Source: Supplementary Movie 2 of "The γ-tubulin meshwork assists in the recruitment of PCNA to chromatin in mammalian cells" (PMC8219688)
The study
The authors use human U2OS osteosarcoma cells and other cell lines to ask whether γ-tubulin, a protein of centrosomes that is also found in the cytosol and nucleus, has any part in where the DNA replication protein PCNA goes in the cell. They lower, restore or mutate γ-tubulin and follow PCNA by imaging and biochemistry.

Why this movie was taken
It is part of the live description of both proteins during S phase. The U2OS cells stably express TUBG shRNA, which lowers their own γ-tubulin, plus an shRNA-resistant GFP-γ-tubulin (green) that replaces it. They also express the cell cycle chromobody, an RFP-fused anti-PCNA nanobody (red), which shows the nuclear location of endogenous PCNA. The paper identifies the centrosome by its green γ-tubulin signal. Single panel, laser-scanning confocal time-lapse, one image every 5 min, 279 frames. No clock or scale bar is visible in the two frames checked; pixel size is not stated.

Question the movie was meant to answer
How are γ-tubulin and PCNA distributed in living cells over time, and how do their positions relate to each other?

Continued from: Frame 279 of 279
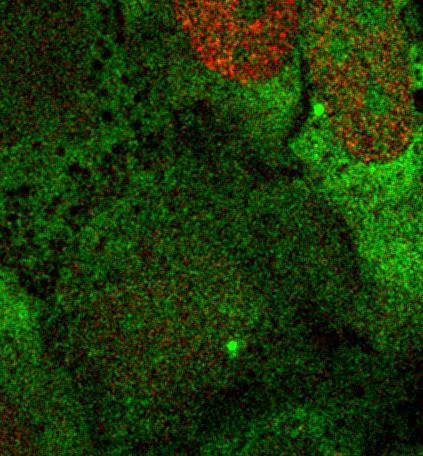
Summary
These U2OS cells keep GFP-γ-tubulin in a broad cytosolic pool and in compact centrosomes, while the chromobody reports nuclear PCNA. For about 7 h the central cell's PCNA is a fine grain that slowly brightens and partly recurs between frames, which fits early S phase but is too fine to stage. Its centrosome starts beside the nucleus, moves off into the cytoplasm from about 4 h, and the nucleus folds and unfolds between roughly 6 and 8 h. A beaded rim and the first interior foci can be followed from about 7 h. Between 8 and 10.9 h they become bright foci at the nuclear edge and interior, then cluster inside, consistent with mid to late S phase as known from other work (PMC3447815). The foci fall to about three by 12 h and vanish near 13 h, probably as clamps are unloaded. The lower-left cell follows up to an hour later. Meanwhile the central centrosome returns to the nucleus and, late in S phase, twice resolves briefly into two adjacent spots. The central cell then stays in interphase, probably G2, until the end at 23.2 h. Throughout, neighbouring cells protrude, retract and remake contacts, probably through actomyosin; no mitosis is seen.

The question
The movie answers the question partly. It clearly shows γ-tubulin in the cytosol and at centrosomes, and PCNA in nuclei (frames 44, 69), with PCNA gathering into replication foci in S phase and dispersing afterwards (frames 88–167). The centrosome moves beside, away from and over the nucleus, but has no more chromobody than its surroundings at any stage (frames 44, 69, 132, 279). Large-scale positions therefore look mostly separate. The brightest PCNA foci in the central and lower-left nuclei carry a little GFP (around frames 132–158), suggesting γ-tubulin nearby. That GFP is small compared with the surrounding nuclear signal and grows with chromobody brightness, so bleed-through would look the same. The movie cannot show binding, or whether γ-tubulin directs PCNA, since no γ-tubulin-depleted cell is compared.

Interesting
The central cell shows no mitosis for about ten hours after its last PCNA foci disappear, against a mean G2 of about 3.4–4 h in U2OS and two other human cell types (PMC6423720). This could be G2 delay or arrest from light stress or altered γ-tubulin. The absence of division is clear; the cause is a guess. Imaging less often, adding a G2 marker and comparing cells without replacement would test it.

Its nucleus bends on the side facing the centrosome, deepens to a waist by about 7 h, then largely unfolds by 8 h. Microtubule forces could indent the envelope, though crowding or tilt might look similar. I am moderately sure of the reshaping. Three-dimensional imaging with nocodazole or dynein inhibition would test it.

Its centrosome leaves the nucleus before clear PCNA foci appear, shows as a close doublet at about 11.2 and 12.1 h, and lies over the nucleus by 13.8 h. Centrosome duplication and centrosome–nucleus tethering might both follow the cell cycle here, but one cell and one section make this weak evidence. A centriole marker and three-dimensional distance in many PCNA-staged cells, with and without linker proteins such as SUN1/2, would test it.

